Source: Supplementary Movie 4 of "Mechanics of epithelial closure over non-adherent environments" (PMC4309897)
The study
The authors grow sheets of epithelial cells around patterned areas that cells cannot attach to, and study how cell sheets behave at such gaps and what forces are involved, varying the size and shape of the gap and the cell type.

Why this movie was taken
It belongs to a set in which the size of a circular gap is varied. HaCaT cells (a human keratinocyte line), with no drug or knockdown mentioned, were seeded at high density on a microcontact-printed fibronectin pattern, left 1-2 h to attach, and floating cells were washed off before filming. The central disc, 200 µm in diameter, carries no fibronectin and is blocked with Pluronics, so it is non-adhesive. Single panel: phase contrast in grey, with the fibronectin-coated area shown in red and the gap appearing as the dark disc. There is no fluorescent marker for the cells themselves. The printed clock runs from 00:00 to 48:00 h over 91 frames (roughly half an hour apart). Scale bar 50 µm.

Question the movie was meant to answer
How do the cells around a gap of this size, and the edge of the sheet facing it, behave over time, and does the outline of the gap change?

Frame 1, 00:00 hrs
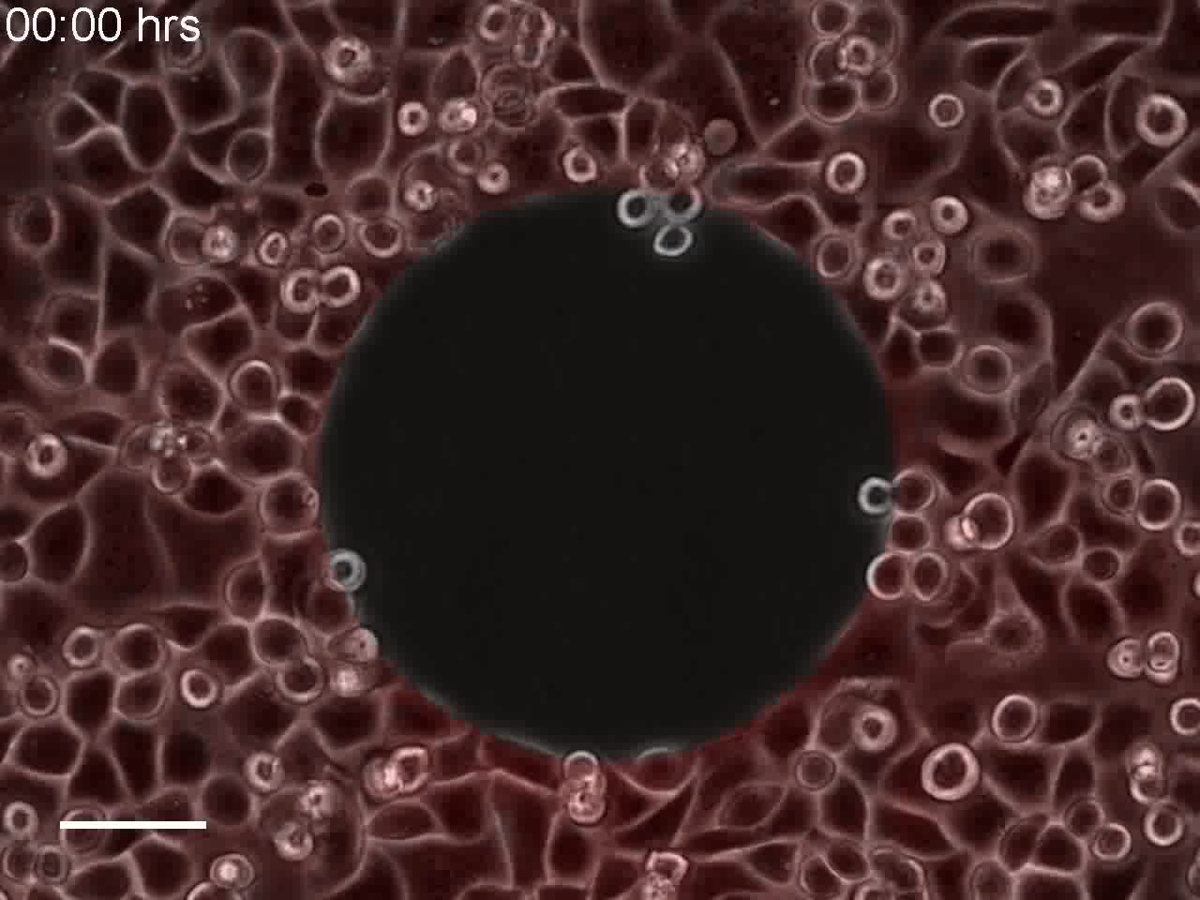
HaCaT keratinocytes are building an epithelial sheet around a 200 µm disc that offers them no foothold. On fibronectin, integrins let each cell anchor, push out lamellipodia and pull, while cadherin junctions couple neighbours so that tension passes from cell to cell. Over the Pluronic-blocked disc integrins should find no ligand, so crawling should fail. In other epithelia, a sheet can still cross such a region if its edge cells contract a shared actomyosin cable, or if the sheet stays suspended from its anchored surroundings. The experiment asks whether keratinocytes can do this across a gap many cells wide, where a cable's inward pull should be weak because the edge is only gently curved.

At the start the sheet is young and incomplete. Many cells have already flattened into polygons with shared borders, but numerous rounded, phase-bright cells remain, probably late attachers, cells resting on the layer, or some dividing or dying. Patches of fibronectin still look thinly covered or bare, including along the lower right rim. The disc is empty, and its outline is still the printed circle, set by adhesion rather than by tissue tension. The few cells overhanging the rim stay round, consistent with having nothing to spread on.

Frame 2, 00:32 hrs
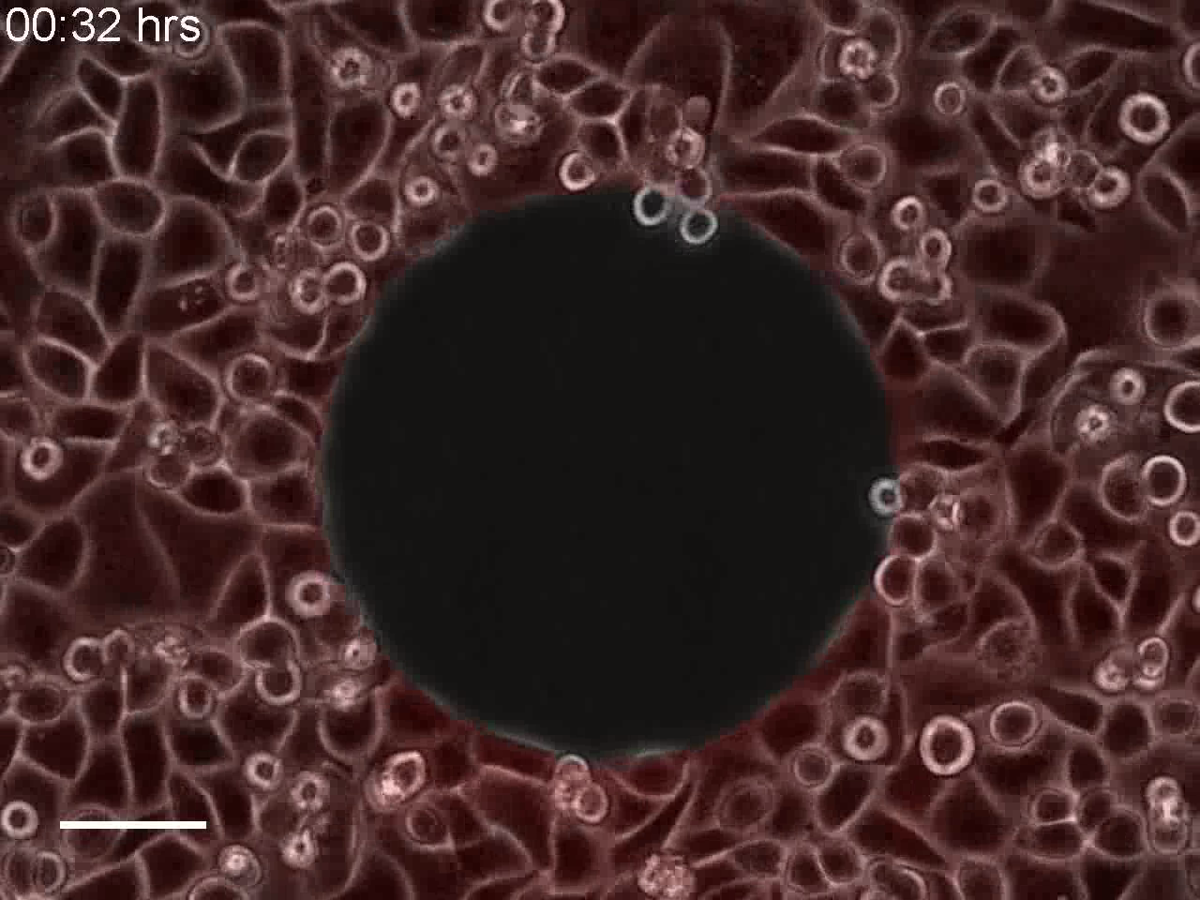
The keratinocytes are still converting from settled cells into a spread sheet, and all of that progress is on fibronectin. Beside the gap, several cells that were rounded half an hour ago have lost their bright phase halo and flattened, some taking angular borders against neighbours. This is probably integrin engagement driving actin-based spreading, with cadherin contacts forming as membranes meet. The larger rearrangements lie in loosely packed regions, where cells still have matrix to spread into. A thin strip of uncovered fibronectin persists along the right rim, so the sheet has not fully reached its own boundary.

The disc's outline is unchanged, with no protrusion or bridge into it. Cells overhanging the rim have not spread: those at the upper and right rim remain round, while the one at the lower left is gone from its place. A round cell now sits just inside the sheet there, perhaps the same cell pulled back by neighbours, though half-hour sampling cannot establish its identity.

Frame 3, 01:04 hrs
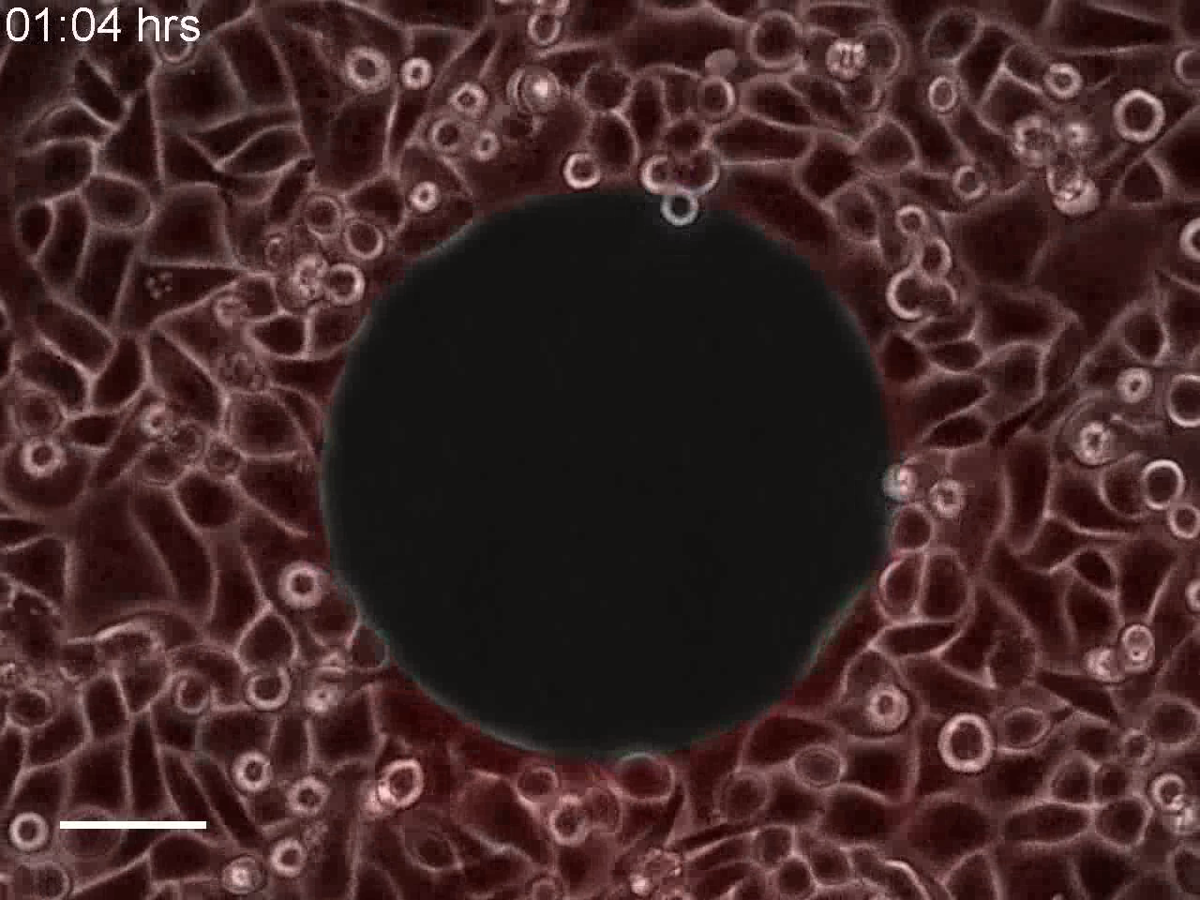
The keratinocytes are tightening into a cohesive layer while the cells nearest the gap settle their contacts on fibronectin. Beside the right rim, two rounded neighbours have broadened and now meet along a straight shared border, and below them a cell lies elongated against the pair. Elsewhere, more cells show angular, sharply outlined borders. This probably reflects adhesion to matrix and cadherin contacts that flatten the membranes together, with cortical actomyosin tension straightening them.

Overhanging cells are shifting toward the matrix instead of entering the disc: the one at the right rim now straddles the edge, and at the top only one round cell still overhangs, with two others just behind it on fibronectin. Pulling by attached neighbours or grip on the matrix at the rim could both explain this.

The gap's outline is unchanged. Strips along the lower rim still look thinly covered, possibly by flat lamellae that phase contrast barely shows, so no continuous tissue edge or cable is evident yet.

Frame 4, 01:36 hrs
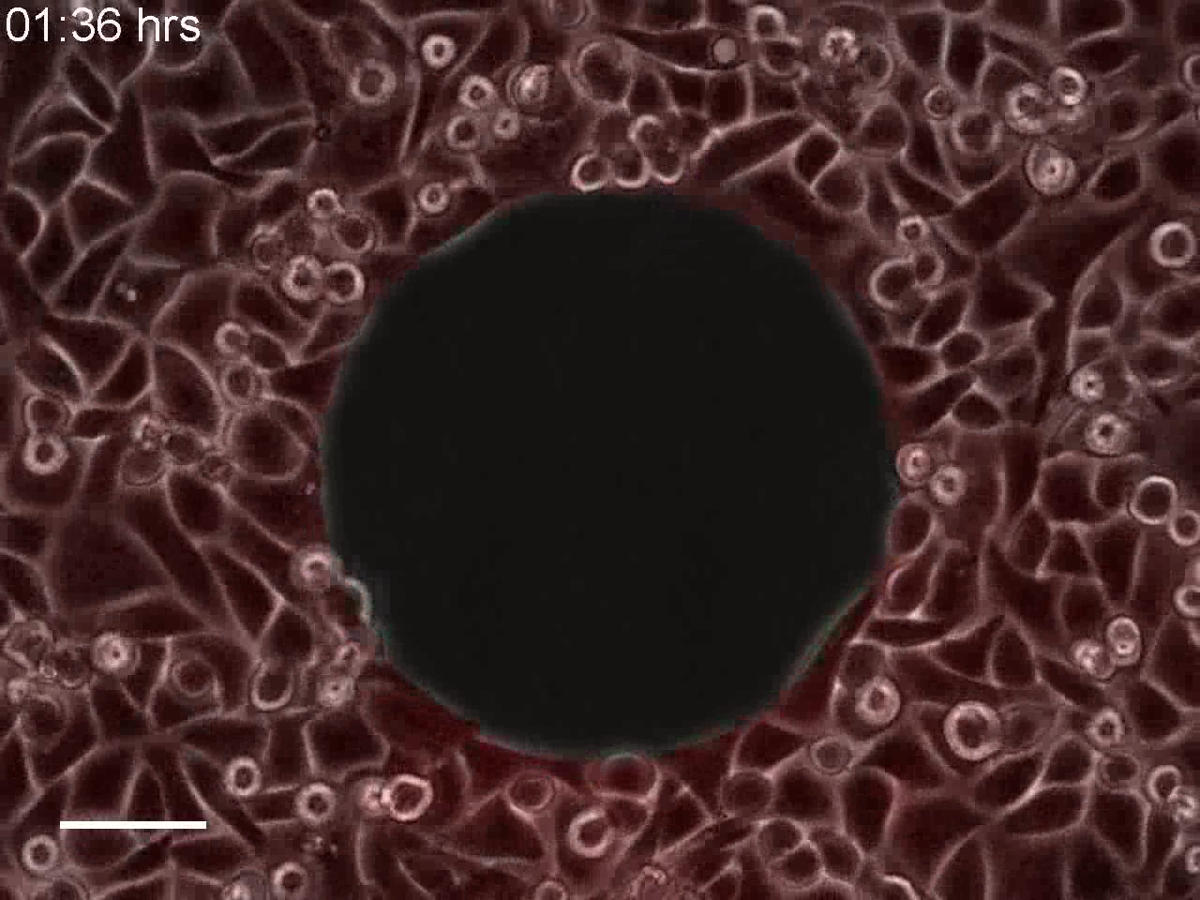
The keratinocytes are recovering the last obvious stragglers from the gap edge while the sheet behind keeps consolidating. The round cell that overhung the top rim is no longer over the disc, and a row of round cells now sits just behind that edge. The cell straddling the right rim lies wholly on fibronectin. Both are still rounded, so they moved without visibly spreading, which makes a pull from attached neighbours, or simple rolling or drift, more plausible than crawling.

Traffic is not all one way: at the lower left rim a cell now bulges slightly over the non-adhesive surface with a smooth, convex border. That is probably cell body pushed out by crowding or held by its anchored side, not a lamellipodium gripping the disc.

Away from the right rim, loosely outlined cells have gained sharp, angular borders, and a long smooth cell margin now flanks a narrower, sparsely outlined strip. The gap remains essentially the printed circle, with no sustained advance.

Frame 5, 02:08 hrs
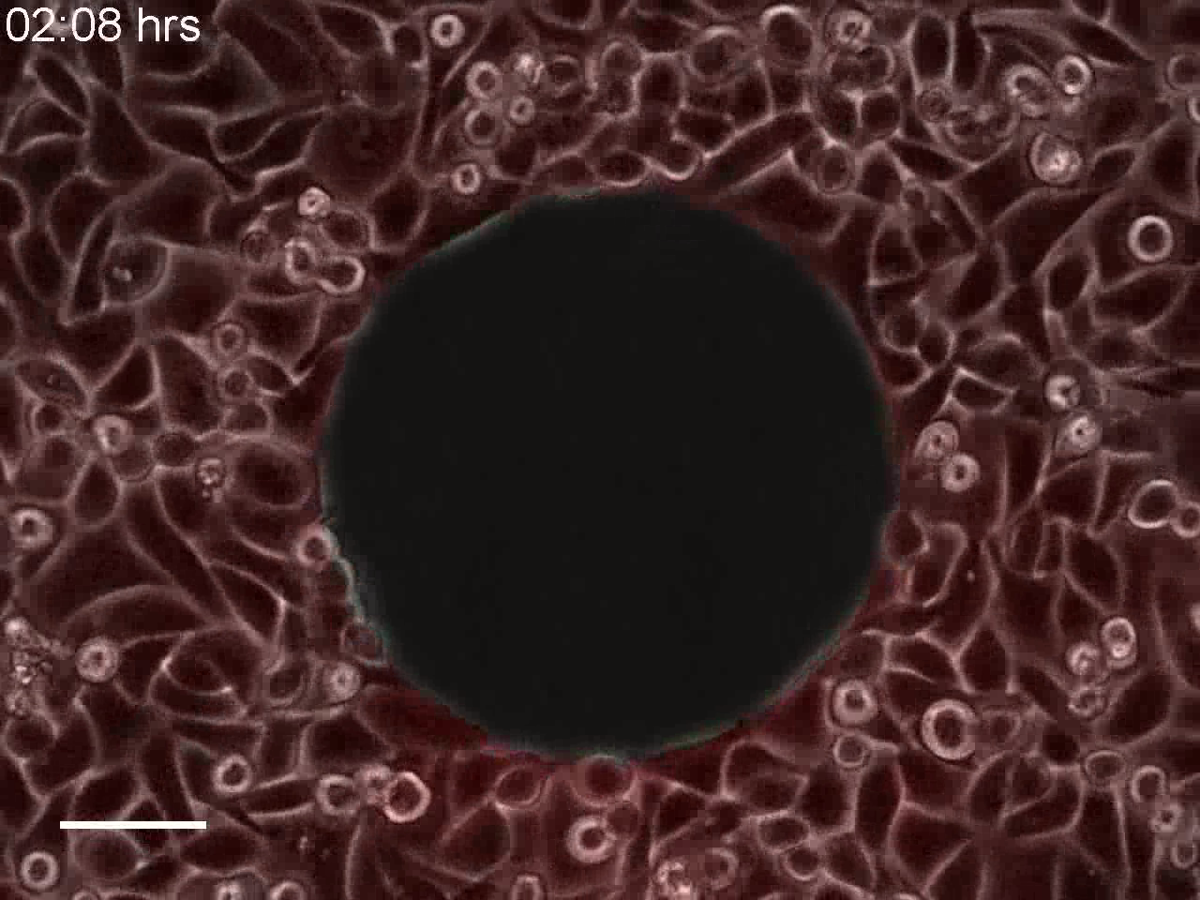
The late-attaching keratinocytes beside the gap are now joining the sheet. Most of the round cells behind the top rim and a cluster near the upper right rim have lost much of their phase halo, and low, angular cells with shared borders occupy those places. These stragglers were probably viable cells short of matrix, which spread once integrins could engage fibronectin.

The rounded pair at the right rim has instead moved several micrometres away from the disc without flattening, so it may be riding on a spread cell beneath. Near the lower right rim, rounded cells shift in differing directions while polygons behind them change shape. The contacts are therefore still remodelling, with no coordinated flow toward the gap.

At the lower left, the small overhang persists as a scalloped margin, favouring cells held from their matrix side over a passing bulge. It has not progressed, and the gap stays essentially circular.

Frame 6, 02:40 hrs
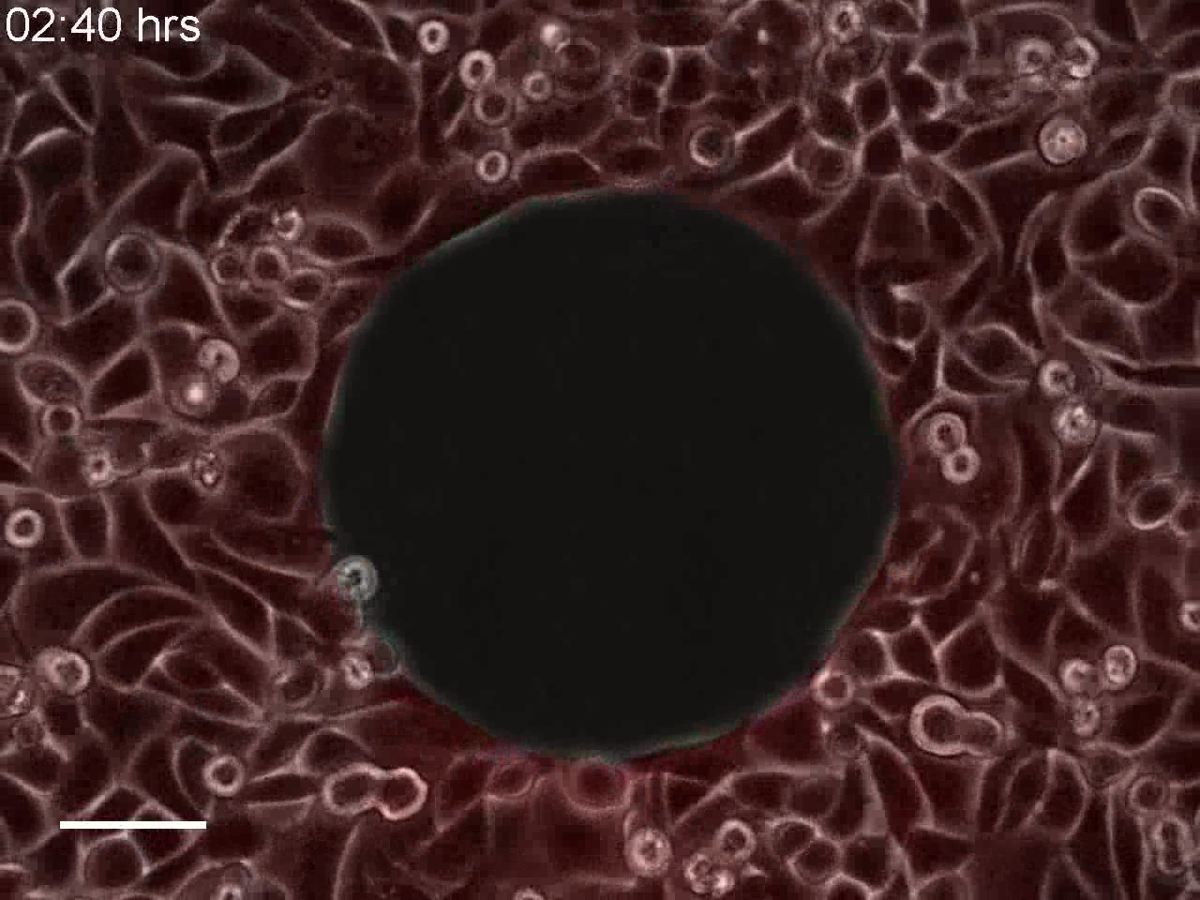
The keratinocyte sheet keeps spreading wherever it has fibronectin, while its most visible excursion over the gap fails to hold. At the lower left rim, the scalloped overhang has largely given way to a round, phase-bright cell sitting over the non-adhesive disc, with only a small bulge left below it. Either a cell there lost its spread and rounded up, or the round cell formerly just behind the rim was pushed out some 15-20 µm by crowding. Its roundness indicates no grip on the disc, and it is probably held only at the matrix side. My earlier preference for a persistent, anchored overhang now looks too strong.

Left of the gap, several small rounded cells have been replaced by broader polygons, and a thin cell margin now follows the rim, suggesting spreading that stops where ligand ends. Near the lower right rim, two rounded neighbours share a figure-eight outline; contact or a late division could explain it. The gap otherwise remains the printed circle.

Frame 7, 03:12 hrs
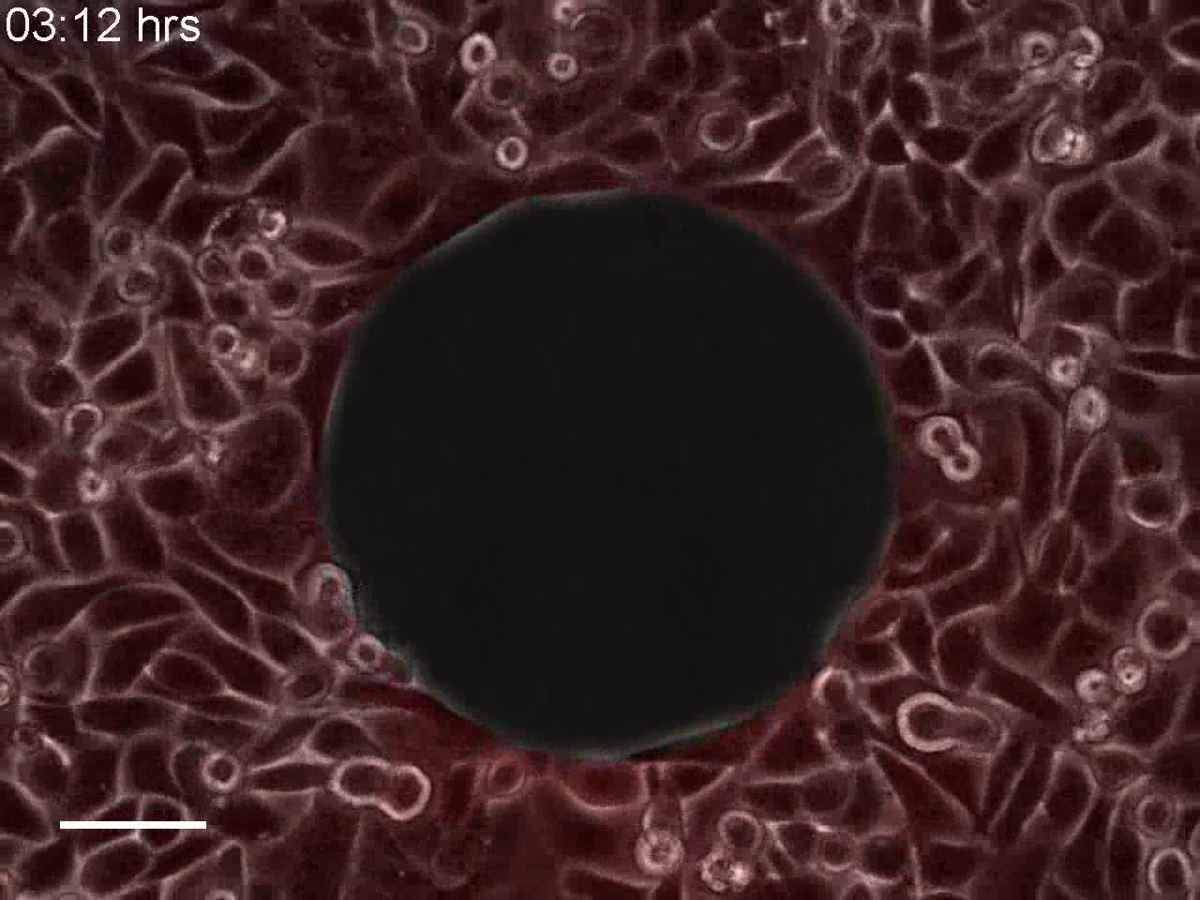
The keratinocyte that rounded up over the disc is regaining its hold on the sheet. At the lower left rim it now lies about 10 µm back toward fibronectin, stretched along the edge and straddling it, with much of its halo gone. Because it changed shape as it returned, re-adhesion on its matrix side, perhaps helped by a pull from neighbours, fits better than passive drift. The bulge below it has given way to a round cell at the rim and a low, indistinct margin, so the overhang there is still being remodelled without advancing.

Between the bottom and the lower right rim, a spread margin has instead begun to leave the boundary: its edge runs straighter than the printed arc, about 4 µm inside it, with a thin dark sliver lacking fibronectin behind. That is probably a thin cell margin suspended between anchored ends, under tension.

Pairs of rounded cells are settling unevenly. In the figure-eight near the lower right rim, one partner has flattened and lengthened while the other stays bright; the pair at the right rim now shares a waisted outline. Daughters of a division or two cells adhering could both look like this. The gap is circular except for that shallow chord.

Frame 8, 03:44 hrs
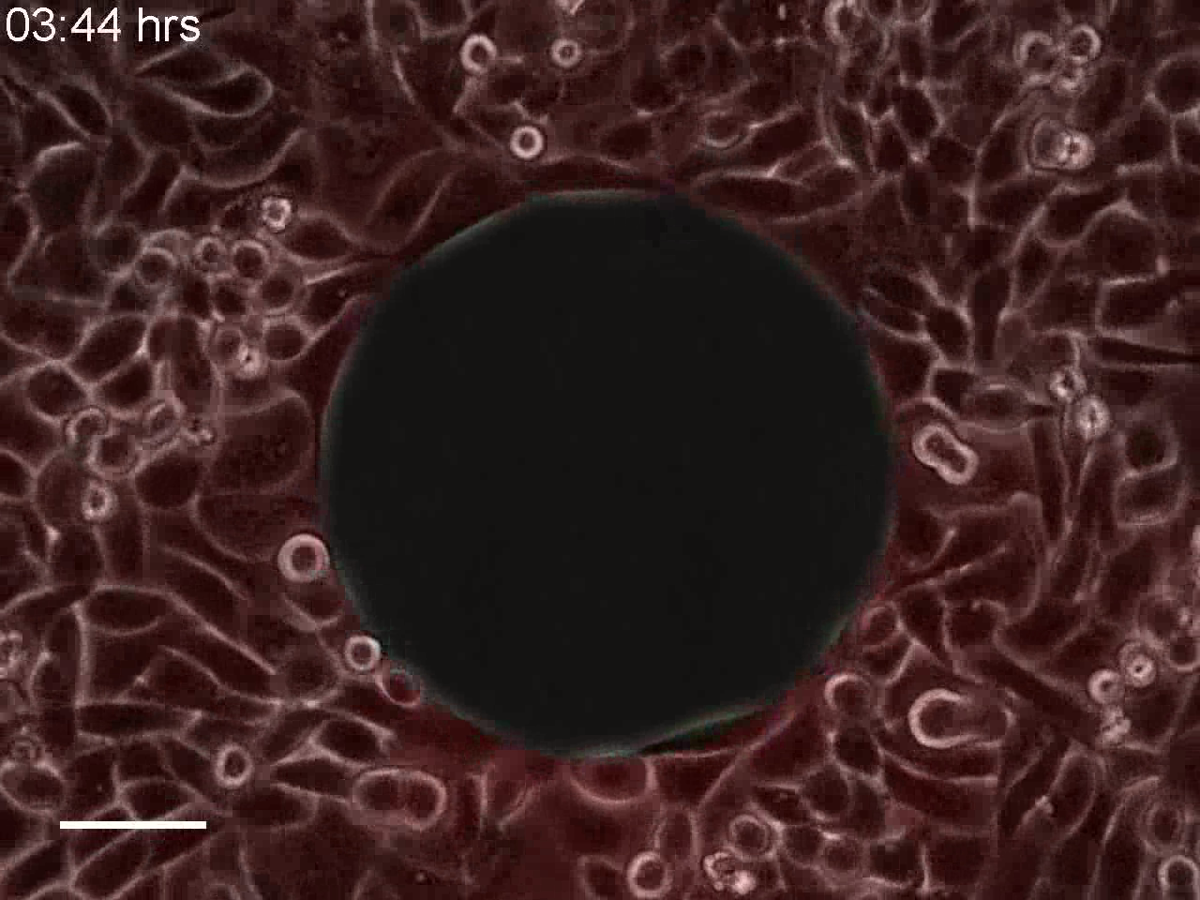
The keratinocytes have cleared the overhang at the lower left rim, again by withdrawing to fibronectin. Where a stretched shape straddled the edge, a sharply round, bright cell now sits about 10 µm away, almost wholly on the matrix side, with a low cell below it. My re-adhesion reading now looks too strong: the stretched shape may have been these two cells overlapping, and the round one is not spreading. A pull from attached neighbours or loose drift fits better. Next along the rim, the indistinct margin has resolved into a cup-shaped cell tucked against the edge.

The suspended margin between the bottom and lower right rim is still gaining: its straight edge now lies about 6 µm inside the fibronectin boundary and the dark sliver behind it has widened. With no protrusive front, tension between the anchored ends remains the likelier cause, though myosin is not labelled.

Paired cells are compacting: the pair below and left of the gap has lost its waist and much of its halo, while the right rim pair has shortened but stays bright. Cadherin-mediated contact growth is probable, though post-division spreading remains possible. Above the gap, two rounded cells have given way to low, elongated ones, some lying along the rim. The gap has narrowed only along that one chord.

